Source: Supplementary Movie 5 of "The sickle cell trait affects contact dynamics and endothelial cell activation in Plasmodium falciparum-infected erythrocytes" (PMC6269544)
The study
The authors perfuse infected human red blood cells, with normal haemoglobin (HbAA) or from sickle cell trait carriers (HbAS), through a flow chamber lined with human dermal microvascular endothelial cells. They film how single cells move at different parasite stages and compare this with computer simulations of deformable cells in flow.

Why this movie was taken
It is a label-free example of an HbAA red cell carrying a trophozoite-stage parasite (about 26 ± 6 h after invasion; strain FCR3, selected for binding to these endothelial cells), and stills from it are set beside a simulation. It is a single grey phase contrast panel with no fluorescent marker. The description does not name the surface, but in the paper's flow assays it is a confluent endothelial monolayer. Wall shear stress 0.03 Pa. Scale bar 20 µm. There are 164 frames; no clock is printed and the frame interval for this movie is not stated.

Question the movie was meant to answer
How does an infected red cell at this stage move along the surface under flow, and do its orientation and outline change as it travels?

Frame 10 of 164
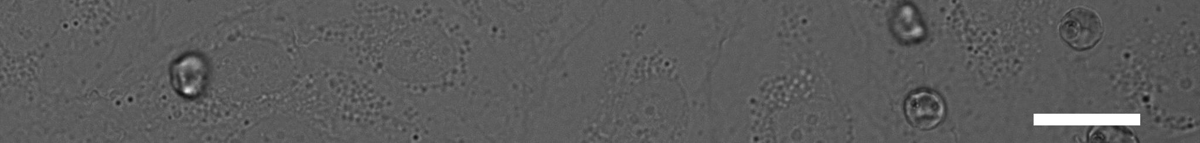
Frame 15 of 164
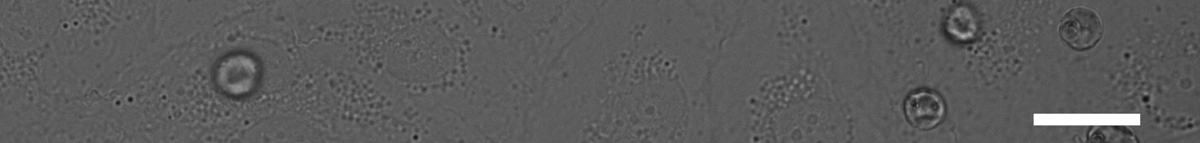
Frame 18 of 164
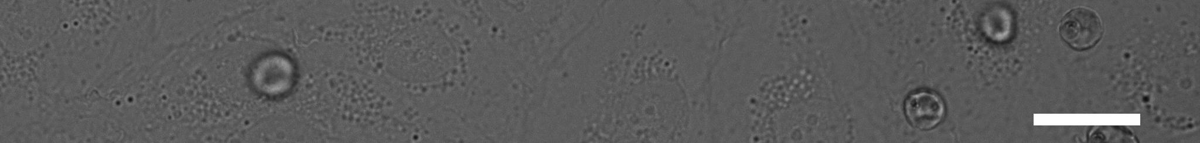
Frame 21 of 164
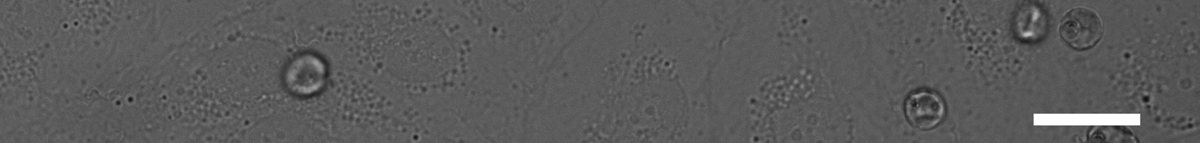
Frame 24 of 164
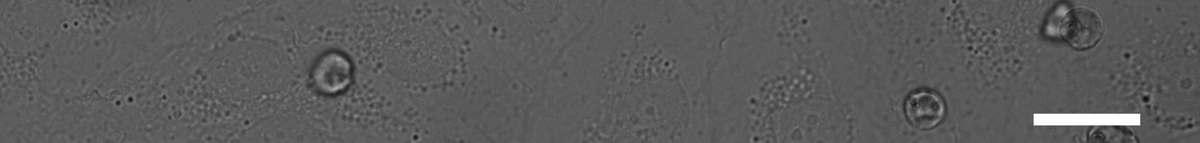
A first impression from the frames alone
Each half-turn covers a nearly fixed distance although travel speed varies about threefold. Seen: edge-on views near frames 8, 28, 51, 79 and 122 are about 36-41 µm apart, while speed falls from about 2 to 0.6 µm per frame and partly recovers. Time per half-turn goes from about 20 to about 42 frames. The fast edge-on part also stretches, from about 8 to 14 frames. Known: a free disc in steady shear turns at a rate set by shear, so slower travel alone should shorten the distance per turn. Inference: contact drag seems to brake sliding and turning by about the same factor, stretching the whole cycle in time while leaving it little changed in distance. A grip without slip would need far less travel per turn, so the contact acts more like a lossy friction layer than a pivot.

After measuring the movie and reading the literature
A slowing infected cell kept its flip distance
One malaria-infected red cell, filmed flipping along vessel-lining cells, slowed more than twofold before it stuck, yet each of its four half-flips covered 35-41 µm, so it slid much more than it rolled; whether other cells do this was not established.

Not settled first: no binding-blocked or uninfected control and no flow marker at known height exist here, so the cause is untested. In 0 of 4 other cell movies is the pattern clearly repeated.

A disc-shaped infected red cell flips end over end along endothelium and slows before sticking. Does its turning follow time or distance? In this one cell, distance. Five edge-on views, seen by eye, give four half-turns lasting 20.6, 22.9, 27.8 and 42.4 frames but covering 38.8, 40.5, 37.0 and 35.1 µm. Edge-on passages vary with CV 0.33 in time and 0.10 in length. The slope of log distance on log speed is 0.15 (0.08-0.21 for timing error). A fixed distance predicts 0 and a fixed period predicts 1, so distance shrinks a little. Leaving out the last half-turn, in which the cell brushes an adherent neighbour, the slope is 0.20 (-0.04 to 0.40) and speed varies only 1.4-fold.

Flow did not slacken: out-of-focus cells crossed at 103-127 pixels per frame early and late. Flow right at the surface was not measured.

Elsewhere, Movie 1 is ambiguous: its slopes run from -0.01 to 0.73 by landmark. Movie 3 leans against, with a steady period as distance changes. Movie 9 changes cycle length at steady speed. Movie 11 gives opposite signs and was mistracked.

The interpretation is half right. Slip is large: rolling over the rim would need about 10-12 µm per half-turn (estimate), and the simulated cell advances 1.01-1.08 lengths (3 half-turns). But plain friction under a slipping cell should speed turning. Keeping the ratio needs a second brake on turning: a thin fluid layer, as classical near-wall theory predicts (recalled), or bonds that must peel. The film cannot choose.

The source paper comes close. Fig. 7a plots simulated contact against distance, with swellings about every 10 µm; Fig. 4c shows simulated speed and contact time varying inversely with knob density. Measured dwell time (Fig. 7c) and mean speed (Fig. 2a) together imply roughly 50-90 µm per half-turn, my estimate. I saw no measured travel per turn and no remark on this mismatch. Figs 1-7 and Supp. Figs 5 and 6 were viewed.

I rate this a real, modest observation in one cell: probably ordinary near-wall motion, not shown to be general. What remains new is the measured travel per half-turn as one cell slows. Plotting tilt against distance for the paper's many tracked cells, with CD36 blocked and unblocked, would test it.

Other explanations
(1) Chance or a neighbour effect in four half-turns: 0.25. For: one cell, last half-turn confounded, no clear repeat in 4 movies. Against: the frame-79 transit, before the neighbour is reached, already takes 7.0 frames but 7.4 µm. (2) Local shear fell with the cell, by relief or shelter of the monolayer: 0.2. For: gives fixed distance with no contact. Against: out-of-focus cells keep their speed, though these lie at unknown heights and do not report near-wall flow. (3) Grip without slip: under 0.02. Against: would need about 10-12 µm per half-turn (estimate); seen 35-41. (4) Measurement artefact: about 0.03. Against: no repeats, timing seen by eye, stable to the cut chosen.

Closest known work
Nearest opened: PMC6269544 (source): same assay and flipping; shows simulated contact against distance and an inverse relation of simulated speed and contact time. Left as new: measured travel per half-turn within 1 cell while it slows. PMC7066226 (opened at search words): trophozoites flip and schizonts roll on CD36, flipping quicker at higher shear, under 1 µm/s; no travel per turn in the passages seen. PMC3665641 (opened at search words): rolling sphere model with bonds rupturing at the trailing edge; no slip ratio in the passages seen. PMC8767062 (abstract only): red cell orbits in free shear. Recalled, not opened: Goldman, Cox and Brenner 1967; Fedosov, Caswell and Karniadakis 2011; Dasanna et al. 2017 (not found). With these unread, absence in print is not shown.

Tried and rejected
First background subtraction lost the cell after frame 106; redone. First flow-line fit locked onto a wrong track; redone by band. Second moving cell: only shallow width minima, turns not countable. Movies 1, 3, 9, 11: no clear repeat, Movie 3 against. No-slip rolling rejected by distance. Dropping the neighbour-affected interval widens the slope range to -0.04 to 0.40; fixed time (slope 1) is still excluded for this cell. Schizont phase movie (Movie 6) not opened: the limit of five was used.

